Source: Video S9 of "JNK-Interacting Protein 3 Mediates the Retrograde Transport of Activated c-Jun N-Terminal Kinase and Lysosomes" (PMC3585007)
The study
The authors film fluorescently tagged cargos moving in the long sensory axons of the posterior lateral line in intact, living zebrafish embryos and larvae, and test what the scaffold protein Jip3, which binds the kinase JNK, does in axonal transport.

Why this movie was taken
To follow two cargos in the same axon. A proximal axon segment is filmed at 2 days post-fertilization; genotype is not stated for this movie, and no treatment is mentioned. Lamp1-mTangerine (red) marks lysosomes; JNK3-mEos (green, unconverted form) marks the kinase JNK3. Both are expressed from injected DNA in a few neurons. The channels were taken one after the other on a confocal microscope, at 2-3 frames per second. The caption lists merge, Lamp1 and JNK3 panels, but the frames seen show only one strip, labelled Merge. The clock is in seconds, 0 to about 197. The caption gives a 10 µm scale bar, not visible in these frames. Left-right orientation is not stated. The arrowhead marks a particle chosen by the authors.

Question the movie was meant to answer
Do lysosomes and JNK3 travel together or separately along the axon, and in which directions?

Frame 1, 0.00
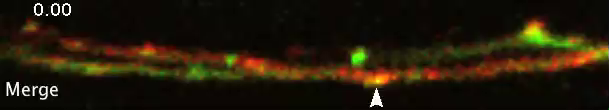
These are long sensory axons of posterior lateral line neurons, whose cell bodies lie near the ear and whose axons run down the trunk to the hair cells of the neuromasts. In axons generally, microtubules point their plus ends away from the cell body, so kinesins carry cargo outward and dynein carries it back. Lysosomes, marked here by the membrane protein Lamp1, tend to return toward the cell body for degradation and recycling. JNK3 is a soluble kinase, so it probably needs an adaptor to ride on a vesicle or motor; Jip3, which binds JNK and has been linked to both motor types, is a candidate. If JNK3 rides on lysosomes, the two labels should move as one; if not, they should part.

At the start, the labelled processes run as closely apposed strands, probably neighbouring axons or branches, and both cargos are spread along them with local concentrations. Lamp1 and JNK3 overlap at the arrowheaded particle, whereas a compact JNK3-rich body just beside the strand shows little Lamp1, and other stretches are mostly Lamp1. The cargos are therefore only partly coincident. A single frame cannot show direction or shared transport, and overlap at this resolution could be two carriers passing close together.

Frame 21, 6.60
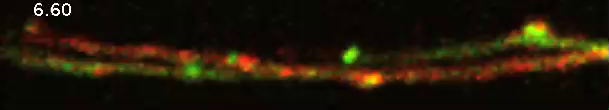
The arrowheaded carrier keeps its JNK3 signal as it creeps a short way along the axon, less than its own length in 6.6 s, closing on a Lamp1-richer focus that stays in place just ahead of it. The labels stay together throughout, which strengthens the case that JNK3 sits on or is tethered to this lysosome, although two adjoining carriers remain possible. At this slow pace, the delay between channels should barely offset them.

In the upper of the two strands beyond, a smaller focus with both labels runs the opposite way, covering more than twice its own length. Carriers bearing Lamp1 and JNK3 therefore move in both directions from the start. The JNK3-rich body beside the strand shifts the same way as the arrowheaded carrier by a similar amount, and a Lamp1-rich patch farther along also edges that way. The large mixed swelling and another JNK3 spot hold nearly still, so the whole field is not drifting, but local stretching of the tissue could explain some of the creep. Fast axonal lysosomes in other neurons often reach about 1 µm/s; the arrowheaded carrier's motors are probably paused, weakly engaged or pulling against each other. Without knowing where the cell body lies, neither direction can be called retrograde.

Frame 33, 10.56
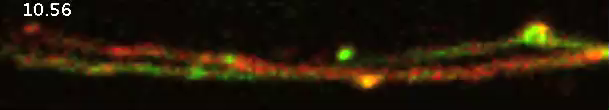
Lysosomes in these strands are moving in both directions. In the upper strand, the smaller double-labelled focus keeps advancing toward the marked carrier, and farther back a Lamp1-rich carrier with little JNK3, nearly still until about 9 s, sets off the same way. Another Lamp1 focus comes from the other side and reaches the creeping Lamp1-rich patch, so that by 10.56 s the patch looks elongated without having advanced toward the marked carrier. A pause followed by a run suggests that motors engaged or a tether let go.

The marked carrier keeps both labels and creeps on until, by about 10 s, it overlaps the Lamp1-richer focus that was ahead of it; from here its signal may come from two organelles. The JNK3-rich body beside the strand creeps the same way, while the large mixed swelling holds its place. If the strands share microtubule polarity, as neighbouring axons generally do, the opposed movements imply different motors, but which is dynein-driven remains unknown. Joint movement of one focus and the low JNK3 on another suggest that lysosomes differ in how much of this kinase they carry.

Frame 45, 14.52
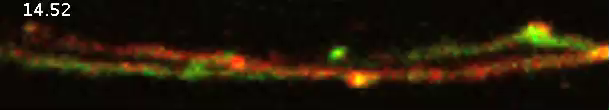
The Lamp1-rich carrier farther back in the upper strand now makes a clear run toward the marked carrier. Between 10.56 and about 13.2 s it covers several of its own lengths, roughly ten times faster than the marked carrier creeps, then spreads into a diffuse stretch. Little JNK3 goes with it, suggesting that a fast lysosome run does not need much of this kinase aboard. Ahead of it, the smaller double-labelled focus slows as it nears the creeping Lamp1-rich patch, which still edges the opposite way, so traffic from both sides is converging on one place in this strand. Crowding or a local track feature could slow cargo there, but that is a guess.

The marked carrier continues its own way with both labels, now overlapping the focus it met. The JNK3-rich body beside the strand keeps pace with it, while the large swelling stays put. Such lockstep could mean two similarly driven cargos, but local tissue or axon movement is also possible, so this creep alone is weak evidence for motor-driven co-transport.

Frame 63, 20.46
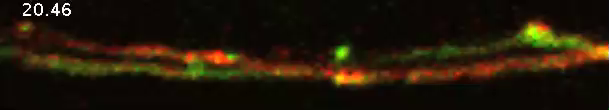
The marked carrier is creeping past the Lamp1-richer focus it met, so its compact signal lengthens from about 15.5 s and by 19.47 s briefly resolves into two foci. The leading focus, with both Lamp1 and JNK3, keeps advancing in its earlier direction, while the trailing, more Lamp1-rich one stays where a focus already lay before the carrier arrived. Two organelles passing therefore explains the lengthening better than stretching or tubulation of one, although exchange of material during the contact cannot be excluded. JNK3 staying bright on the moving front supports its association with that carrier.

The JNK3-rich body beside the strand turns back slightly after about 18 s as the leading focus moves on, and the large swelling holds still. That breaks the earlier lockstep and weakens tissue movement as the explanation for the creep.

In the upper strand, the Lamp1-rich patch keeps easing in the marked carrier's direction, and the Lamp1-rich carrier that had run toward it halts close by near 17 s. Neither makes a further sustained run.

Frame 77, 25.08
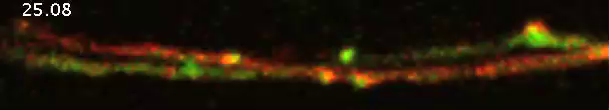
The marked carrier has cleared the focus it was passing, and two separate foci are distinct by 22.11 s. The leading one keeps its direction until about 23.4 s, then nearly stalls, while the trailing one remains close to where it lay before the carrier arrived. The separation is thus best read as a mobile carrier leaving a nearly stationary one rather than as fission, which these frames do not show. Both foci now show Lamp1 and JNK3, in proportions that vary partly because the channels are taken in turn, so some JNK3 resides at the stationary site too.

In the upper strand, the Lamp1 carriers that had converged part again. One becomes compact and by 25.08 s has advanced toward the separated pair as far as a nearly stationary JNK3 spot, while a fainter Lamp1 focus leaves the other way after about 23 s. The overlap with the JNK3 spot could be a real encounter or just a passing one; shared movement afterwards would be the test. The JNK3-rich body beside the strand edges back and then pauses, and the large swelling stays put.

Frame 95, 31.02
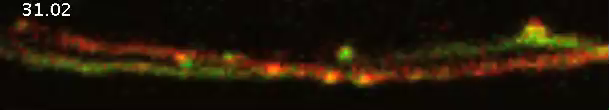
A Lamp1-rich lysosome in the upper strand pulls free of the JNK3 spot it had overlapped at 25.08 and runs toward the pair of separated foci. By 27.06 the two are clearly apart, and the lysosome goes on advancing without a long pause, covering about three times its own length by 31.02. The JNK3 spot stays where it was, probably on a paused or anchored carrier, so that overlap was a passing encounter. The lysosome nonetheless carries JNK3 of its own: a weaker JNK3 focus keeps pace with it along the whole run, about a third as bright as that on the carrier it approaches. This is joint movement opposite to the marked carrier's earlier direction.

Behind the JNK3 spot, another Lamp1 focus moves the opposite way from about 28 s, with at most weak JNK3, so two-way lysosome traffic runs within one strand.

The separated pair barely moves. The focus nearer the oncoming lysosome edges back toward its partner after 29 s, so their separation is not steadily driven. The JNK3-rich body and large swelling remain nearly stationary, arguing against whole-axon drift.

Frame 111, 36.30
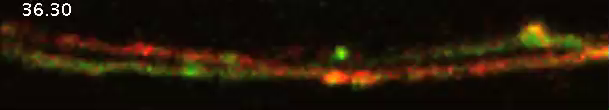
Lysosomes in these closely apposed strands are clearly moving both ways at once. The Lamp1 focus that left the JNK3 spot makes a sustained run away from the pair, covering several of its own lengths by 36.30 and leaving behind the JNK3-rich spot beside it in the lower strand. That spot barely shifts, and only the other way; the moving lysosome itself carries only weak JNK3.

The double-labelled lysosome running the opposite way keeps advancing toward the pair. The nearer member of the pair moves ahead of it and meets its partner at about 34.65, and by 35.31 their signals form one elongated cluster. By 36.30 the nearer focus has turned back and overlaps the newcomer, so the two carriers seem to be passing each other. Its JNK3 is far stronger than the newcomer brought, which fits the original member reversing better than the newcomer alone. Crowding at a shared stopping place or tethering could explain the brief cluster; fusion is not shown. If they do share one axon, opposite-moving carriers can pass without blocking each other.

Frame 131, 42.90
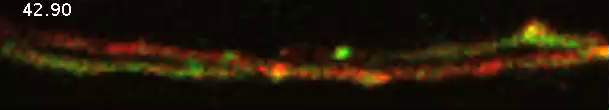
A carrier with both labels now makes the clearest joint run so far. The nearer focus leaves the cluster after 36.30 and travels back along the strand for about three of its own lengths. It is fastest until about 39.6 s, then slows and nearly stalls by 42.90. Lamp1 and JNK3 stay together on it throughout, although two linked carriers cannot be excluded. Its JNK3 is as strong as on the marked carrier before the encounter and about three times that of the newcomer, so this is most likely the marked carrier, which has reversed and resumed its original direction.

At the same time, a second front with both labels moves the opposite way through the stationary partner's position, about two of its own lengths by 42.90. It is probably the newcomer continuing its course, though the partner's own signal overlaps it. Joint transport in both directions within seconds suggests that JNK3 can ride with lysosomes driven by either motor type.

In the upper strand, the Lamp1 focus that had run away slows to a creep and lengthens, while the JNK3 spots, the JNK3-rich body and the large swelling barely move, excluding whole-axon drift.

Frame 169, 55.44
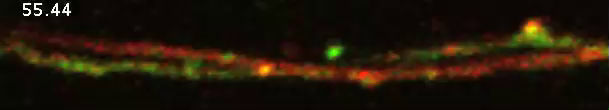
The carrier that moves with both labels has paused and then restarted in the same direction, which fits motors that disengage or are held back and then re-engage without switching polarity. It hardly shifts until about 51 s, then covers roughly its own length by 55.44. Lamp1 and JNK3 stay together through both phases, strengthening the case for joint transport. The JNK3-rich body also creeps that way, but steadily, even during the pause, so the restart is not simple drift. The partner left behind stays near its place.

The large swelling stays put, yet a Lamp1-rich lysosome travels straight past or through it. It comes from the convergence beyond the swelling at about 43 s, reaches the swelling's base near 49 s and goes on along the same strand, several times faster than the double-labelled carrier and with little clear JNK3. The swelling is therefore passable and need not be its source. Lamp1 meanwhile concentrates at the swelling's outer tip, with more JNK3 at its base, suggesting a mixed depot of cargos rather than one organelle. Beyond the partner, a Lamp1 carrier starts toward the convergence from about 50 s, so the adjoining strand carries the opposite traffic too.

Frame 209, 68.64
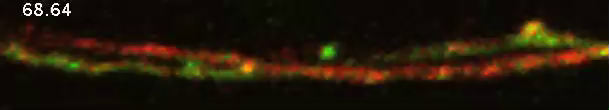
The double-labelled carrier finishes its run and stalls again, still holding Lamp1 and JNK3 together, so the association survives another move-and-pause cycle. It advances about its own length by 59.7 s, then barely creeps until 68.64, stopping where the two strands diverge. Crowding or a change in the microtubule track there could hold it, but that is a guess. JNK3 spots just ahead of it in both strands hold still, so the earlier advance was not axon drift. Its late creep is small and says little about motors.

In the strand bearing the large swelling, a Lamp1-rich lysosome moves away from the swelling until about 61 s, then turns and moves back toward it by 68.64. Its track is continuous through the turn, so one lysosome reverses direction, as expected if opposing motors take turns. Only weak JNK3 accompanies it. In the adjoining strand, two Lamp1 carriers run in succession toward the convergence beyond the swelling while the double-labelled carrier is stationary. The partner left behind stays near its place.

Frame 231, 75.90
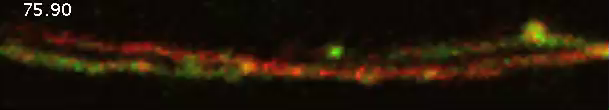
Lysosomes keep running both ways while the double-labelled carrier stays parked, so its stall is not a general halt in transport. In the strand beside the swelling, two Lamp1-rich lysosomes with weak JNK3 run close together to where the strands converge beyond it, overlapping a JNK3-rich spot there by about 71-73 s. After 74 s the Lamp1 signal falls and the JNK3 spot reappears in place. The lysosomes probably passed out of view, so this looks like another passing encounter, though their exit is not seen.

In the swelling-bearing strand, the Lamp1 lysosome pauses until about 71 s and then moves away from the swelling again. Its continuous track shows one lysosome alternating direction, probably between opposing motors.

In the lower strand, a compact focus with both labels is moving by about 70 s and advances steadily toward the parked carrier, covering about three of its own lengths in the last 2.3 s. JNK3 keeps pace with Lamp1 above the strand's own level, so this is a second joint carrier, travelling opposite to the parked carrier's earlier run.

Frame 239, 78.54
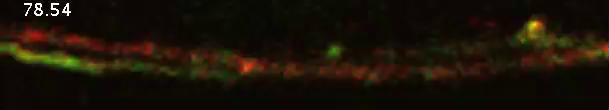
Transport is hard to follow in this interval: the double-labelled carrier stays parked where the strands diverge, and its former partner also holds its place. Lamp1 and JNK3 remain together on the parked carrier until at least 77.55. Its signal then looks more Lamp1-rich, but JNK3 also dims in the neighbouring body beside the strand, so this is not evidence that the kinase has left the lysosome.

The second joint carrier keeps coming along the lower strand, more as a streak than a compact focus, and nears the JNK3 spot there by about 77.5 s before the signal fades. Whether it reached the parked carrier is unknown, but its shared movement up to this point remains evidence for co-transport. In the swelling-bearing strand, the alternating lysosome continues away from the swelling.

By 78.54, Lamp1 in the upper strand and JNK3 in the lower strand strengthen at the end of the segment beyond the divergence, while the middle and the swelling fade. This opposite change, in under a second and across several structures, fits a tilt in focus better than a wave of cargo arriving. A Lamp1 focus could still be present there, but no run into that place is traceable.

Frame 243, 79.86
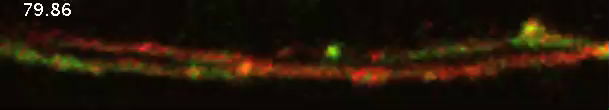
Cargo positions change little here; the main change is that the tissue returns to focus, which supports reading the previous dimming as a tilt. Lamp1 and JNK3 recover through the middle of the segment and at the swelling, while JNK3 fades at the end beyond the divergence, with no cargo seen travelling between them. The double-labelled carrier is still parked where the strands diverge, and its JNK3 signal returns alongside Lamp1 as the JNK3-rich body outside the strand also brightens. The kinase therefore probably never left this carrier, and the stall persists.

A JNK3 spot just beyond it also reappears in place, consistent with an anchored or paused cargo. The Lamp1-rich patch near the former partner's position brightens and broadens without advancing, so neither arrival nor fusion of lysosomes can be inferred. In the swelling-bearing strand, a compact Lamp1 focus with little JNK3 is clear again at 79.86, just where the alternating lysosome would be had it kept its speed through the dim frames. It is therefore probably the same lysosome.

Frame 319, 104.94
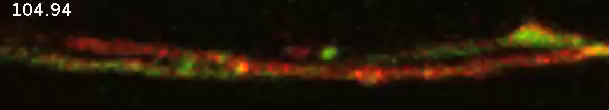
The double-labelled carrier stays parked for the whole 25 s, still holding Lamp1 and JNK3 where the strands diverge, so the two remain associated through a much longer stall than before. It creeps only a fraction of its own length, little more than the JNK3-rich body outside the strand, which says little about motors. Its former partner and the JNK3 spot just beyond it also hold their places, consistent with long-lived stopping or anchoring sites.

Other lysosomes keep moving. In the swelling-bearing strand, a Lamp1 focus, probably the alternating lysosome, waits until about 88 s and then runs toward the swelling, reaching it near 96 s and emerging on the far side; it is the focus beside the swelling at 100.65 and has moved on by 104.94. A weaker JNK3 signal goes with it. In the lower strand beyond the divergence, a Lamp1 carrier without detectable JNK3 sets off toward the parked carrier at about 98 s. The swelling keeps its position while Lamp1 within it shifts from tip to separate foci and then to its outer edge, and it looks broader. Passing lysosomes probably contribute to this rearrangement, though small focus changes could too.

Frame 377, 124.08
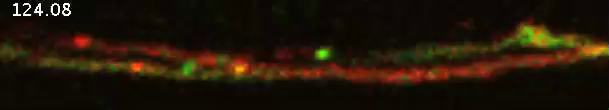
A Lamp1-rich lysosome makes a long run in the lower strand while the double-labelled carrier stays parked at the divergence. First apparent near 111 s at the far end, it heads toward the parked carrier, covering at least two of its own lengths every 3 s until about 121 s, when it nearly stalls short of the anchored JNK3 spot, as if its motors disengage or meet an obstacle. No JNK3 moves with it above the strand's own level. An earlier Lamp1 carrier along the same strand reached the parked carrier's position by about 110 s, also without detectable JNK3, so Lamp1 can run without much of this kinase.

Traffic goes the other way as well. From about 104 s a faint focus with both labels leaves the convergence and runs toward the middle of the segment until about 120 s. In the upper strand, a Lamp1 focus with weak JNK3 moves away from the divergence from about 110 s and is compact by 124.08.

The parked carrier's former partner leaves its site: between about 106 and 112 s its JNK3 shifts roughly two lengths toward the convergence, with diffuse Lamp1 alongside, and stops there. That site is therefore not permanent.

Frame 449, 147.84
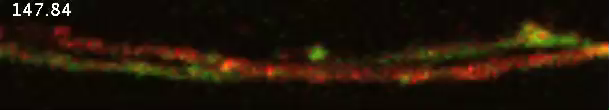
The lower-strand lysosome restarts its run toward the parked double-labelled carrier, so its earlier stall was temporary, as if its motors re-engaged or an obstacle cleared. By 128.04 it lies over the anchored JNK3 spot, and the JNK3 spot stands alone again afterwards, another passing encounter rather than stable co-transport. It reaches the parked carrier's position near 132 s, making that carrier look briefly broader, and then continues beyond it as a Lamp1 streak until about 136 s. It therefore passes the parked carrier without stopping or joining it, so the stall site does not block every lysosome, at least if both share one axon.

The double-labelled carrier creeps nearly its own length in its old direction over 24 s, further than the JNK3-rich body outside the strand, while the JNK3 spot shifts slightly the other way. Weak motor pull is therefore plausible. It still shows both labels in fluctuating proportion.

In the upper strand, the Lamp1 focus with weak JNK3 moves away from the divergence until about 129 s and then nearly stalls. The swelling keeps its place while another Lamp1 carrier from the convergence passes it near 141 s, and both cargos remain concentrated at the convergence.

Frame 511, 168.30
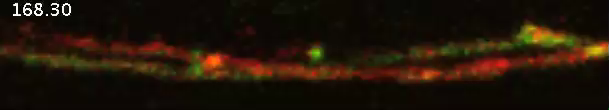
The double-labelled carrier is moving again, in its old direction, which supports renewed motor pull after the long stall. It covers nearly its own length by 168.30, more than half of that after about 161, while the JNK3-rich body outside the strand stays still. Axon drift is thus an unlikely cause. The JNK3 spot just beyond also holds its place, so the carrier closes in on it without merging; whether that spot will block it is unknown. Lamp1 and JNK3 remain together on the carrier, with their balance swinging from mixed at 151.14 and 165.00 to Lamp1-rich at 154.77 and 168.30; channel delay or focus could cause these swings, and steady loss of JNK3 is not shown.

Other carriers move both ways. In the strand beside the swelling, a Lamp1 focus with some JNK3 leaves the convergence at about 151 s and runs until about 164 s in the carrier's direction, while a diffuse Lamp1-rich patch shifts the opposite way until about 151 and then mostly stalls. In the upper strand, a Lamp1 carrier with little JNK3 runs toward the divergence from about 150 s until it blurs near 168 s. The swelling stays anchored.

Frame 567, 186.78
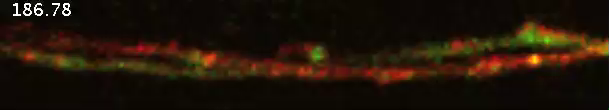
Two carriers bearing both labels now run in succession along the strand beside the swelling, the strongest evidence so far that JNK3 can travel with moving lysosomes. The first leaves the mixed concentration where the strands converge after about 174.6 and the second about 5 s later. Each covers roughly two of its own lengths every 3 s, with little sign of pausing, in the direction the parked carrier has favoured. Lamp1 and JNK3 keep the same pace, apart from small offsets expected from channel delay. The matched speeds suggest the same motor type, probably with Jip3 or another adaptor linking JNK3, but this movie cannot show either. The site of convergence therefore looks like a pass-through or staging point. By 186.78 the first carrier overlaps a Lamp1-rich patch, where its JNK3 still marks it.

Beyond the divergence, a Lamp1 carrier without detectable JNK3 runs the same way along the lower strand from about 167 s, and from about 174 s a fainter focus with both labels does so in the upper strand. Lysosomes moving in one direction thus differ in their JNK3 load. The original double-labelled carrier slows to a creep against the anchored JNK3 spot, while the JNK3-rich body and swelling stay put, so the runs are not axon drift.

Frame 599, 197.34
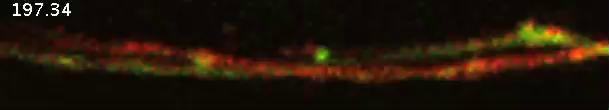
Lysosomes bearing JNK3 keep leaving the convergence in succession, so joint transport is a repeated behaviour of this strand. The second carrier covers about four of its own lengths by about 193 s with both labels together, then becomes hard to separate from the Lamp1-rich patch. The first clears that patch and stays ahead of it, its JNK3 traceable to about 196 s, where a double-labelled focus moving the opposite way meets it. A third double-labelled focus leaves the convergence after about 192 and follows. Steady one-way movement of the three suggests a shared motor type, with JNK3 probably tethered by an adaptor.

The original double-labelled carrier stalls against the anchored JNK3 spot until they are barely resolved. Contact or crowding fits, but fusion is not shown. In the swelling-bearing strand, a Lamp1-rich focus with little JNK3 runs into the swelling by about 195 s, so the Lamp1 rearrangement there is at least partly an arrival. The JNK3-rich body hardly moves.

Overall, the movie shows both joint and separate transport: Lamp1 moves both ways, and so does Lamp1 with JNK3, although the brightest joint carriers run in the arrowheaded carrier's direction, whose relation to the cell body is not stated.

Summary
Along long sensory axons, motors move cargo on microtubules, while adaptors link soluble proteins such as JNK3 to motors or vesicles. Here, lysosomes and JNK3 moved intermittently through closely apposed strands. The arrowheaded carrier held both labels, crept onto a Lamp1-richer focus that was already there, and was clear of it by about 22 s. A double-labelled newcomer ran toward it from about 22 to 35 s, leaving behind a stationary JNK3 spot. They met near 35-36 s and appear to have passed each other: the arrowheaded carrier, recognised by its strong JNK3, ran back from 36 to 42 s, restarted near 51 s and stalled at the strand divergence by about 60 s. It stayed there for most of the next 100 s while other lysosomes kept moving, at least one past it, so the stall was local. It restarted after about 161 s and ended against a JNK3 spot. From about 175 s, three double-labelled carriers left the convergence in succession. The swelling held its place while lysosomes passed and its cargo rearranged. Alternating runs, pauses and one traced lysosome's reversals fit changing motor engagement, but motors were not imaged.

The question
The movie answers this partly: lysosomes and JNK3 travel both together and separately. Joint movement is clearest at 36-42, 51-60 and 175-196 s in the arrowheaded carrier's direction, but other double-labelled carriers ran the opposite way at 1-13, 22-35 and 70-77 s. Lamp1 ran without detectable JNK3 in both directions too, most clearly at 111-136 s and, the other way, at 167-190 s. No sustained run of JNK3 without Lamp1 was traced. Orientation is not given for this movie. In companion movies with captioned directions the head or cell-body side lies so that the arrowheaded carrier's direction would be retrograde; if this movie shares that layout, the brightest joint runs head to the cell body and weaker joint runs away from it. Sequential channels, overlapping strands and a merge-only view prevent reliable counts and leave linked neighbouring carriers possible.

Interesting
1. Lysosomes sharing a strand differed greatly in JNK3: in the lower strand one carried it at 70-77 s, while two later ones going the same way showed none. The brightest joint carriers favoured the arrowheaded carrier's direction. JNK3 loading might depend on which lysosomes recruit an adaptor; purified JIP3 can form an active complex with dynein and dynactin (PMC9799976). I have moderate confidence in the difference and low confidence in the bias, since runs are few. Oriented kymographs from many single axons, in wild type and *jip3* mutants, with simultaneous channels, would test it.

2. The double-labelled carrier stalled where the strands diverge and ended beside a JNK3 spot that had stayed nearly fixed, yet another lysosome passed the same place near 132 s. The stop may therefore belong to the carrier, or to one axon of the pair, rather than to a general obstacle. The stall is certain, its cause a guess. Mapping pause sites in single labelled axons with a microtubule marker, then checking whether later lysosomes stop there, would test it.

3. The swelling kept its position while lysosomes went past or through it near 49, 97 and 141 s, another ran into it by about 195 s, and Lamp1 shifted within it. It is probably a dynamic depot rather than a static aggregate. JIP3 loss causes lysosome-filled axonal swellings in human neurons (PMC8748971), but this animal's genotype is not stated. I am fairly sure of the traffic, less of the swelling's meaning. Photoconverting JNK3-mEos there and tracking its exit, with fast volumetric Lamp1 imaging using a spectrally distinct tag, would test cargo exchange.

